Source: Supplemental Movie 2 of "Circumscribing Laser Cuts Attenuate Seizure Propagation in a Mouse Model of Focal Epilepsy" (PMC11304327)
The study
The authors use tightly focused infrared femtosecond laser pulses to make cylindrical cuts below the surface of the cortex of living, craniotomised mice, around a site where iron chloride is injected to induce focal seizures. They test what the cuts do to seizures, tissue and behaviour.

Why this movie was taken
It illustrates one cut geometry, the closely spaced double cylinder (100 µm spacing). It is two-photon imaging, shown in greyscale after a title card. Circles of 1 mm (inner) and 1.2 mm (outer) diameter are cut every 10 µm, from 550 to 70 µm below the cortical surface; at each level the inner circle is done first, then the outer, before moving dorsally. The label is not stated for this movie; another movie of the set has blood vessels labelled with Texas Red dextran, so vessels are likely but unsure here. Mouse genotype, frame interval and scale bar are not given.

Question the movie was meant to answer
How is the double cut made through the depth of the cortex, and what is seen in the tissue as the laser is scanned?

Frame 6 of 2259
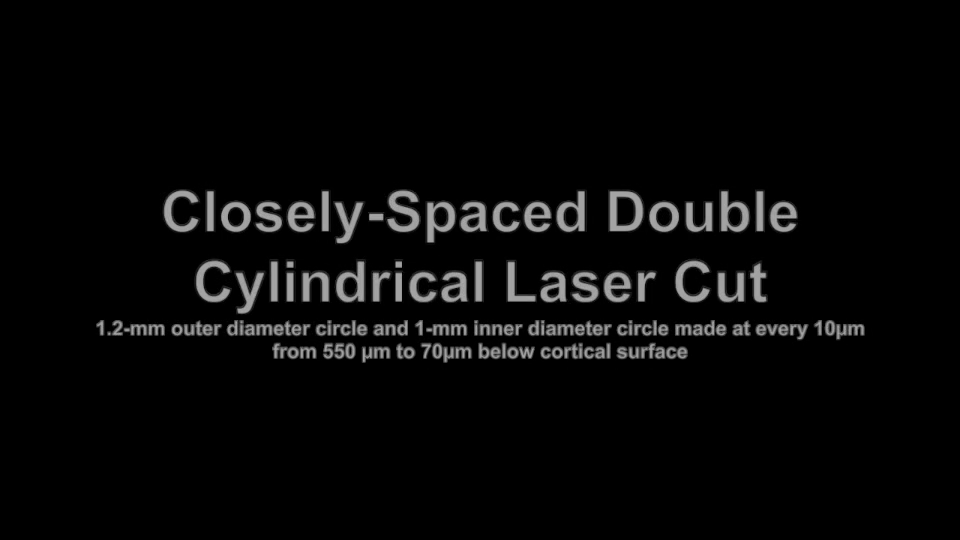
The system is the neocortex of a living mouse, where excitatory and inhibitory neurons work in vertical columns joined sideways by horizontal axons, densest in layers 2/3 and 5. Thalamic input and most long-range output run vertically through the deep layers, while blood arrives from pial arteries through penetrating arterioles and a capillary bed. In focal epilepsy, work in other preparations shows that hyperexcitable neurons recruit neighbours largely through those horizontal connections when surround inhibition fails.

The experiment probes whether the sideways links can be severed while vertical traffic is spared. Tightly focused femtosecond pulses ionise tissue only at the focus, so neurites can be cut at depth with little damage above. The title card gives two concentric circles, 1 and 1.2 mm across, repeated every 10 µm from 550 to 70 µm. That range probably spans upper layer 5 to layer 1, leaving the surface vessels and the base of the column uncut. Working upward keeps fresh damage from scattering light on its way to deeper targets. A second wall 100 µm outside the first would interrupt axons twice.

No tissue is visible yet, so the state of the cortex, its vessels and any label cannot be judged from this frame.

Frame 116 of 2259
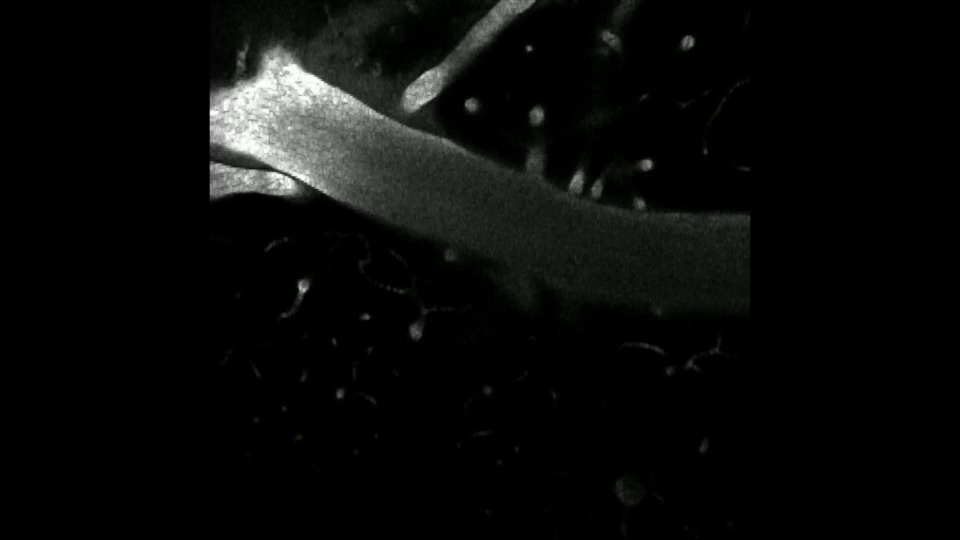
The cortex is perfused and shows no visible cut at this level. The signal fills vessel lumens and leaves the parenchyma dark, which supports a plasma dye such as the Texas Red dextran used elsewhere in the set. Neurons and their axons are therefore unseen, and any injury will have to be read through the vessels.

A broad surface vessel crosses the field, probably a pial vein given its width and the small branches along its flank. Its fine dark flecks are probably red cells, which exclude dye. Round profiles beside it are likely penetrating arterioles or ascending venules cut across, while thin capillaries look beaded, as expected when red cells pass in single file. Sharp lumen edges and no dye pooling argue against bleeding here.

This plane is probably near the pia. Such a large vessel matters because haemoglobin and the curved blood column absorb and scatter light, so cutting directly beneath it may be less effective.

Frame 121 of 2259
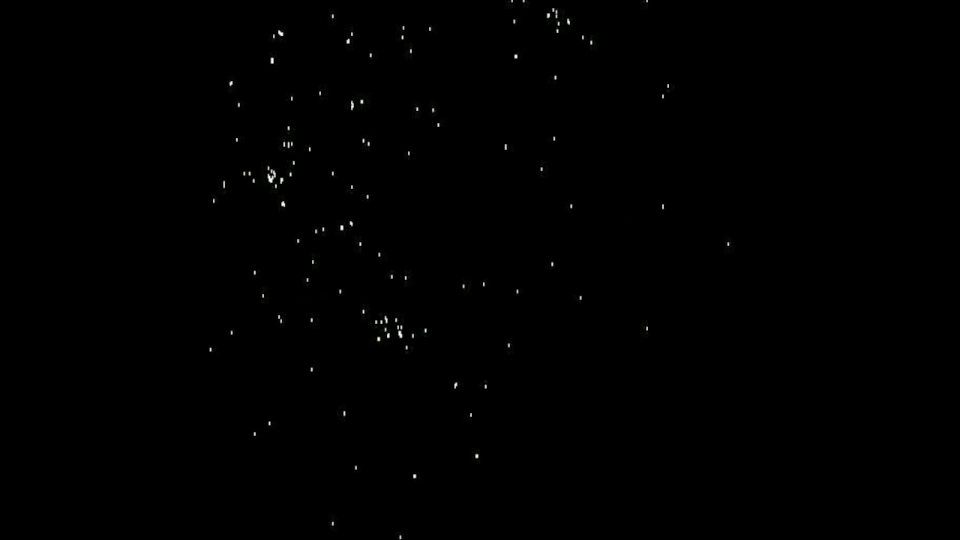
The vessel pattern disappears within about three frames, far too fast for the cortex to have lost its blood supply. More likely the view has jumped from near the pia to a deep plane, probably close to 550 µm where cutting is due to begin, or the detector gain has been cut. Overlying tissue and blood scatter and absorb infrared light, so very little dye fluorescence would return from upper layer 5.

What remains is sparse specks, probably single photon or noise counts, with a few small clusters. These clusters may be plasma-filled lumens of penetrating vessels or capillaries, but their outlines cannot be traced. Isolated specks carry no information about flow at this signal level.

No ring, gas bubble or spreading dye appears, so neither a cut nor bleeding can be claimed. The state of the neurons and axons at this depth remains unseen.

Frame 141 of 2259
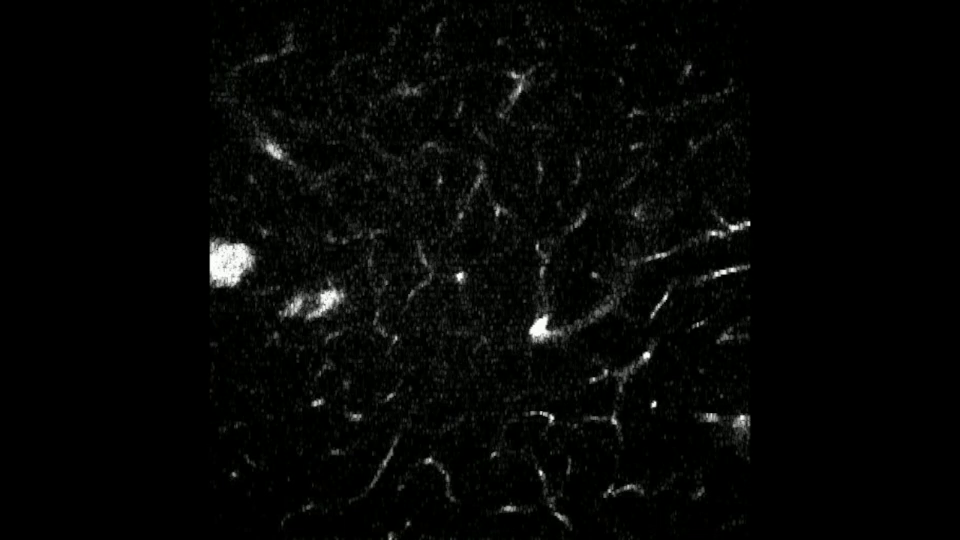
The laser has probably begun to open vessels at this depth, while the capillary bed around the path stays perfused. Dye-filled plasma outlines thin, curving, branching capillaries. Two larger, blurred bright bodies on one side lie along a single line, which fits the first spots of plasma leaking where the moving focus has just crossed a vessel. Penetrating arterioles or ascending venules cut across would look similar. A compact profile elsewhere gives off a curved branch, as where a vertical vessel feeds or drains the horizontal network, and is probably intact.

Single specks changed from frame to frame while a few clusters stayed put, supporting real lumens at the detection limit. The vessels then became visible within a few frames, too fast for regrowth or reperfusion, so gain or focus changed while the view moved along. With no broad pial vessel in view, this is within the cortex, probably near the bottom of the planned cut.

No continuous track marks a wound yet. If the circle has begun, the cut itself leaves little trace until vessels leak, and axons remain unseen.

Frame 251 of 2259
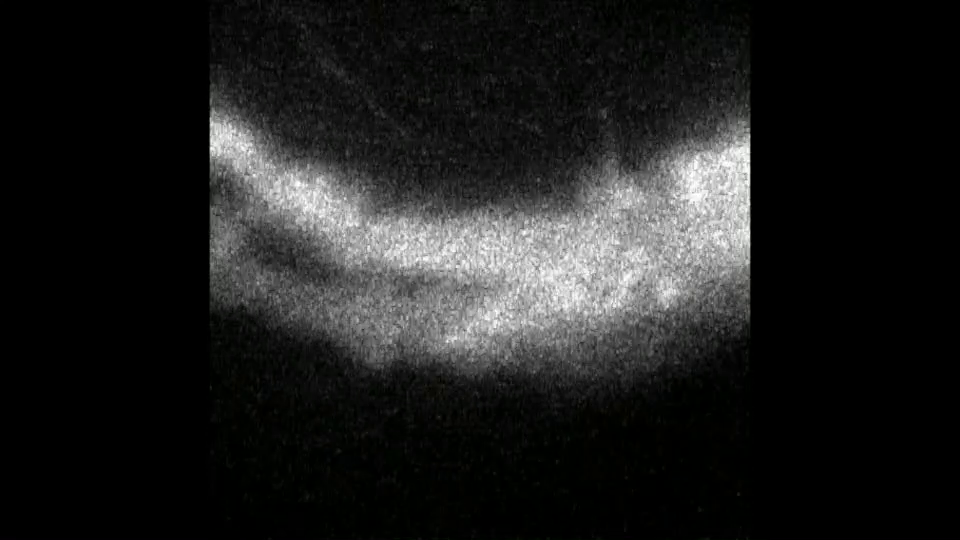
The laser opens the inner circle first, and the outer circle follows on the next trip round the ring. On the first trip the cortex shows mostly intact capillaries. Dye then bursts out as bright spots behind the moving focus and thickens into a bleeding track, probably as severed vessels discharge plasma into the cut. By the second trip the inner track is an almost continuous band, even ahead of the focus, so leakage filled in between the early spots. The outer wound then starts as separate spots and patches beside it, with long stretches of cortex there still unmarked. Over the next trips the outer patches lengthen and two concentric arcs appear.

The bands are tens of micrometres wide, taking the spacing between tracks as 100 µm. That is far wider than the laser focus and favours pooled plasma over the cut alone; autofluorescence from damaged tissue may add to it. In one sector the arcs partly merge, so plasma has probably entered the strip there, although scatter could blur two bands together.

Capillaries stayed sharp on both sides of the fresh inner band, so vascular injury looked confined. Later the interior goes dark, but lost perfusion cannot be separated from lower signal. Axon severing is inferred, not seen.

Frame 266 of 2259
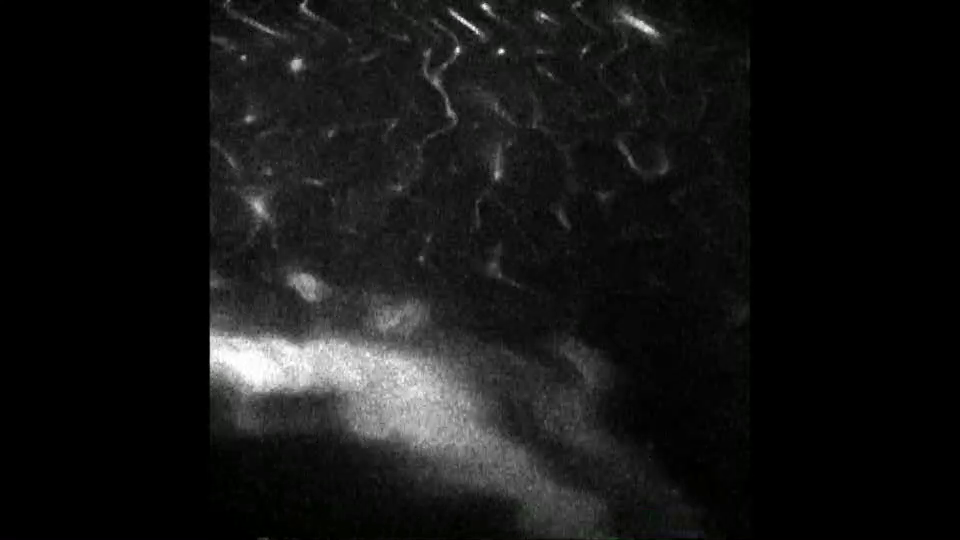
The laser is now on the outer lap of this level. On the side of the ring where two clean tracks run in parallel, the view sits one track spacing further out than on the trip before, so the focus has moved from the inner wound to the outer one. The changing curvature shows different sites round the ring rather than the wound growing. Two leaking tracks run with a darker gap of cortex between them along some stretches, while one sector is merged again, as on the previous trip. The merging is therefore local, probably where larger vessels were opened or scatter is stronger.

At one site a broad, dye-filled branch meets the outer band. It is probably a severed vessel, or plasma tracking along its perivascular space; the frames cannot tell which. In the current view the inner band dominates and the outer is only patchy, consistent with leakage depending on which vessels the laser crosses.

Thin capillaries remain sharp beyond the wound; their slanted, zigzag stretches are probably motion during the scan. The interior is dark, but so is part of the exterior, so lost perfusion inside remains unproven, as does axon severing.

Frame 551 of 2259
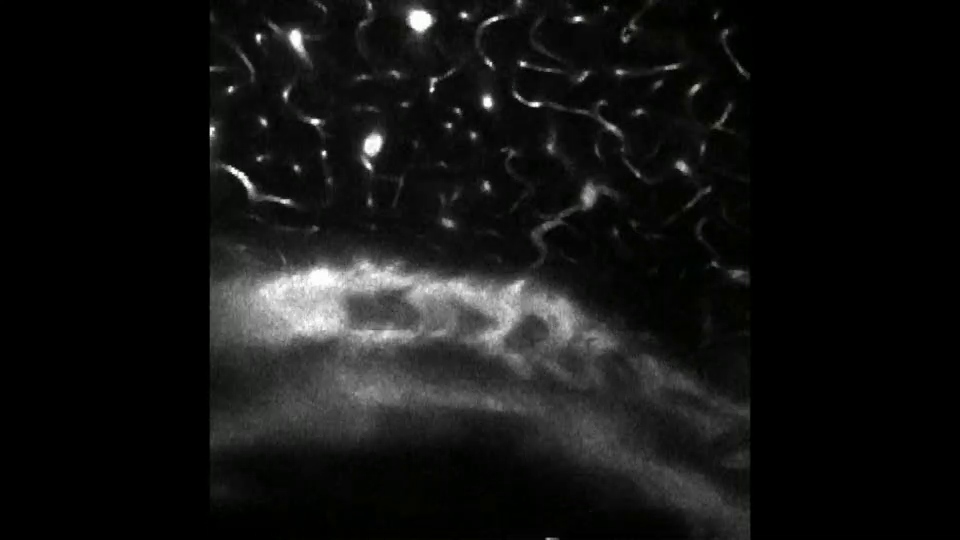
The cut is rising level by level, and dye-excluding pockets now appear in the wounds. The view circles the ring twice, first following the inner track and then the outer, pauses at the same station, and starts again. Four such pauses fall in this interval, and vessel patterns change between them, as expected if each pause brings a 10 µm step.

The pockets begin in the outer track as a smooth, round void in intense leaked plasma. Later laps show rows of round voids along the outer track and, at one stretch, the inner one. They are tens of micrometres across or less and probably cavitation gas bubbles: femtosecond ionisation makes a plasma that expands and leaves gas, which pushes leaked plasma aside. Packed red cells also exclude dye after laser rupture of cortical vessels [PMC3197572], but a string of separate round voids on the laser path fits gas better. Flat edges may reflect motion during a scan.

The outer track is often the brighter. It was cut later at each level and borders intact, perfused cortex, so fresher bleeding with a better supply is plausible.

Inside the ring, a branched vessel and faint capillaries were visible at some sites. Dye therefore still fills some interior vessels, though this does not prove flow. Sharp outer capillaries suggest confined vascular injury.

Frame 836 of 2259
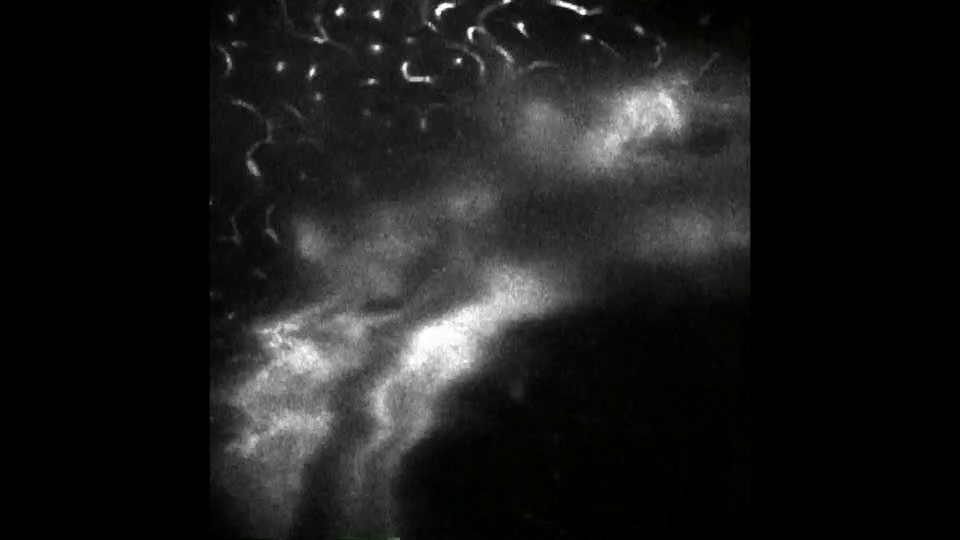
Leaked plasma keeps filling the strip between the two cuts in one sector, while the tracks stay separate elsewhere. The merged sector is the same one that blurred together on earlier laps, so the filling marks a persistent feature of that stretch of cortex rather than a spread round the ring. There the dye now runs in streaks parallel to the cuts, with scalloped dark pockets along the inner track. Vessels severed on both sides probably feed this narrow strip, although out-of-focus light from the tracks adds haze. On the opposite side a dark gap of cortex still parts two clean tracks on each lap.

The outer track at one site holds a cluster of small dye-free pockets, consistent with cavitation bubbles, though islands of surviving tissue or packed red cells would look similar.

Where the view returns to a similar stretch of the ring, both tracks keep a dim, blurred section. An overlying surface vessel may shade it, so it could be either a weakly cut sector or one merely hidden.

Sharp capillaries survive outside, and faint ones remained inside on repeated visits. The currently dark interior therefore does not show that perfusion failed throughout.

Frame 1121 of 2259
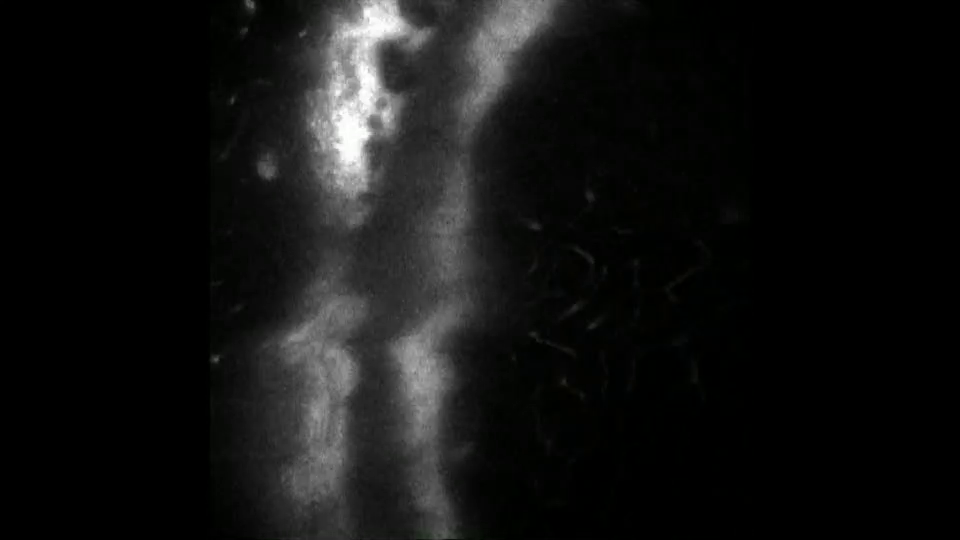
Leaked plasma still outlines two separate wounds, and a darker strip of cortex persists between them along much of the arc. In the sector that merges on every lap, a narrow dark strip now reappears along part of its length, probably because shallower planes cross different severed vessels or are seen with less scatter.

The dye-free pockets strengthen the cavitation reading: at one site, small, mostly round voids lie in rows along both tracks, as expected if gas remains where the focus passed. Surviving tissue or packed red cells would be less likely to line up this way, though neither is excluded.

At a similar stretch of the ring, both tracks again dim together, which favours shading by an overlying vessel over two independent gaps in cutting; weaker cutting beneath that vessel remains possible. The matching sideways steps in both tracks are probably motion during the scan.

Inside the current arc, faint branching capillaries retain dye, and their pattern changed gradually at each return to this station. The enclosed cortex still has filled vessels, but flow and axon severing remain unproven.

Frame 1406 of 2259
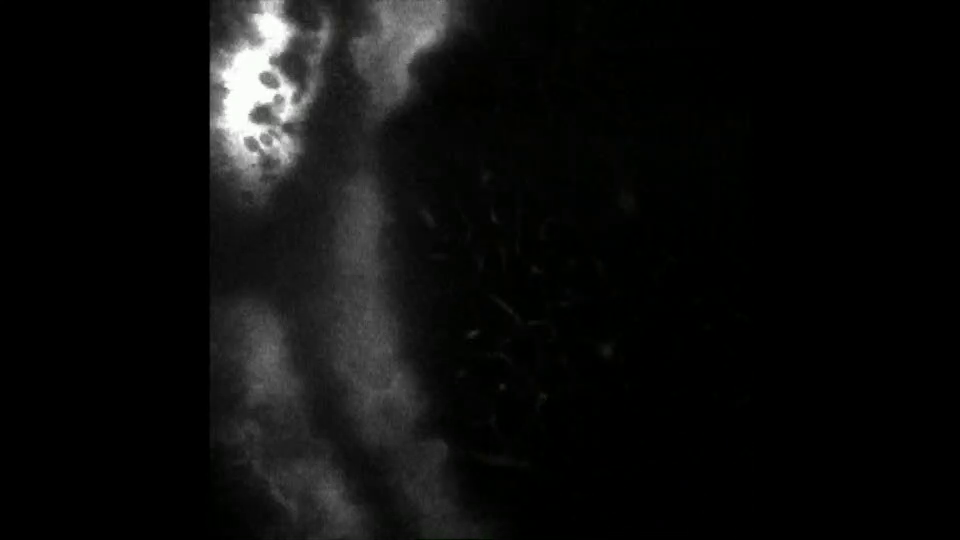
The wounds behave as a local response of each stretch of cortex, probably set by which vessels the laser opened there. When the view returns to the same sites, probably at shallower planes, each keeps its character. One has an intense outer pool of plasma, one is almost merged and streaked, and one has a strong outer track beside a dim inner one.

In the intense pool, round dye-free voids number only one to a few on most stops at the same station, and six or more now. Rows also form: one string runs along the outer track early in the interval and another along the inner track later. Their smooth outlines and position on the laser path fit cavitation bubbles held in leaked plasma. In other work, bubbles left by single femtosecond pulses lasted about 26 s in albumin solution, against fractions of a second in plain saline [PMC9643501], so plasma protein could help them persist. A new plane and fresh cutting could each explain the change in number.

The weak sector recurs in the same place and slants across both tracks, strengthening the case for shading by an overlying vessel; reduced cutting there remains possible.

Inside the ring, capillaries still hold dye, in a changed pattern that fits a new depth. Flow and axon severing remain unseen.

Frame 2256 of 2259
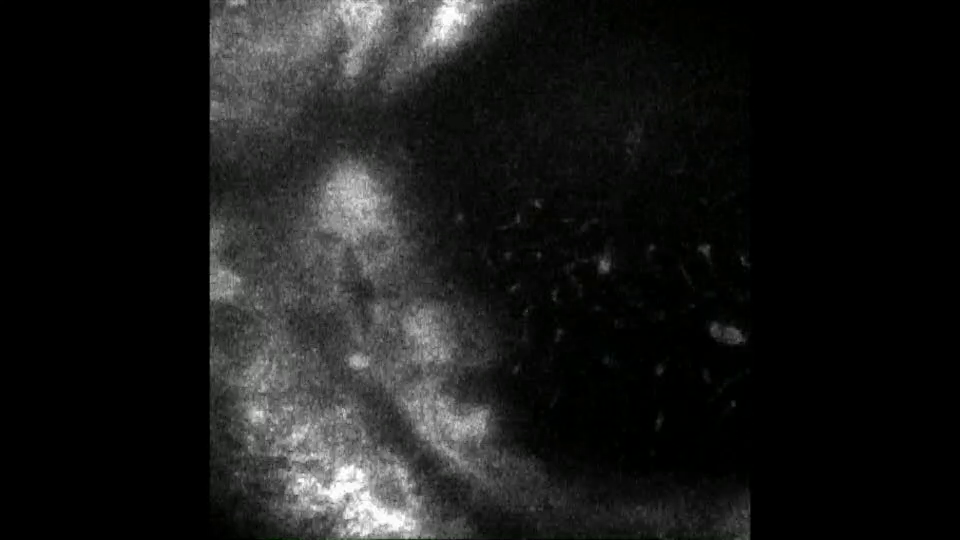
The two wounds have largely lost their separate outlines, and leaked plasma now fills and widens the strip between them on several sides of the ring. At the station revisited on every level, two clean tracks persisted early in the interval. The strip then became a broad, mottled cloud over a few levels and stayed so. Dye may have spread through damaged tissue and extracellular space, as plasma does for hundreds of micrometres after rupture of one penetrating arteriole [PMC3197572]; haze from other planes would look similar. The grainier signal suggests a gain change, so brightness cannot measure leakage. A dark strip still parts the tracks along one arc.

Dye-free voids have gone from the intense pool, but rows of small ones continue along other arcs until shortly before the end. If they are cavitation bubbles, gas is still being left by the cutting, while older bubbles dissolve, move or fall below the plane.

Outside one arc a very bright, sharp-edged body enters view and returns on each level, probably a large vessel met by the rising plane; pooled plasma is possible.

The weak sector persists with a different slant, which fits shading by an overlying vessel; reduced cutting remains possible.

Inside the ring, many short capillary segments and a larger oval lumen hold dye with little haze around them. Vascular leakage thus stays concentrated near the cuts. Interior flow, axon severing and any effect on seizures remain unshown.

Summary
Cortical columns exchange activity through horizontal axons, while capillaries fed by penetrating arterioles supply them. The cuts are meant to sever sideways links around a seizure focus; here only vessels, probably filled with plasma dye, report the injury.

Before cutting, the cortex held sharply outlined surface vessels (frame 116). The first probable leak spots appear in the deep capillary bed at frames 141–149, and a thick bleeding track trails the focus by frame 161. The inner wound is an almost continuous band by frame 177, while the outer begins as patches (frames 181–205); paired tracks follow by frame 225. Dye-free pockets, probably cavitation gas, appear from about frame 277 and recur in rows. One sector merges from the first laps onward, whereas elsewhere a dark strip of cortex parts the tracks. Each site keeps its character over many levels, suggesting that local vessels set the leakage. Between about frames 1617 and 1833 leaked dye fills and widens the strip more generally. Some interior vessels stay filled to frame 2256. Frame interval is unknown, so rates cannot be given.

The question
The movie answers this well for the deeper part of the cut. At each level the view makes one trip along the inner track and a second shifted outward by one track spacing (frames 225 and 257), then pauses at the same station. On the first level the complete inner band beside a patchy outer one shows the order directly. Thirty such pauses, from frame 213 to frame 2253, match thirty levels; the single-cut movie has about 49, the number expected from 550 to 70 µm. If cutting began at 550 µm with 10 µm steps, this movie ends near 260 µm, so the shallow part is not shown. Changing vessel patterns fit a rising plane, but no depth readout confirms it.

As the laser is scanned, vessels leak behind the focus, leakage fills in between the first spots, rounded voids form on the path, and capillaries on both sides of the ring stay dye-filled. Axon severing, a gap-free wall through depth and seizure effects are not shown.

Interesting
1. Interior capillaries still hold dye at frames 1121 and 2256. Vertical supply may sustain the enclosed column after its lateral capillaries are cut. I am confident of dye filling but not of flow; after laser rupture of one arteriole, nearby capillaries stayed open but slowed by about 20% [PMC3197572]. Line-scan red-cell velocity before and after cutting, with hypoxia staining, would test this.

2. Both tracks share a weak sector that recurs for much of the movie and changes slant by frame 2256. An overlying vessel may shade excitation, or weaken cutting and leave axons bridging the ring. Shading is moderately likely, though the surface vessel of frame 116 could not be matched to it exactly; spared axons are a guess. Mapping surface vessels against histology of labelled axons would separate these.

3. Rounded dye-free voids lie on the laser path, often in rows (frames 341, 1163, 1369). The single-cut movie shows similar voids in single file along its one track, which favours gas over clot or surviving tissue. Lasting gas could widen the wound beyond the focus. Confidence is moderate to high for gas and low for widening. Rapid imaging at one plane should show bubbles shrinking, while labelled red cells and a tissue label would identify clot or tissue.

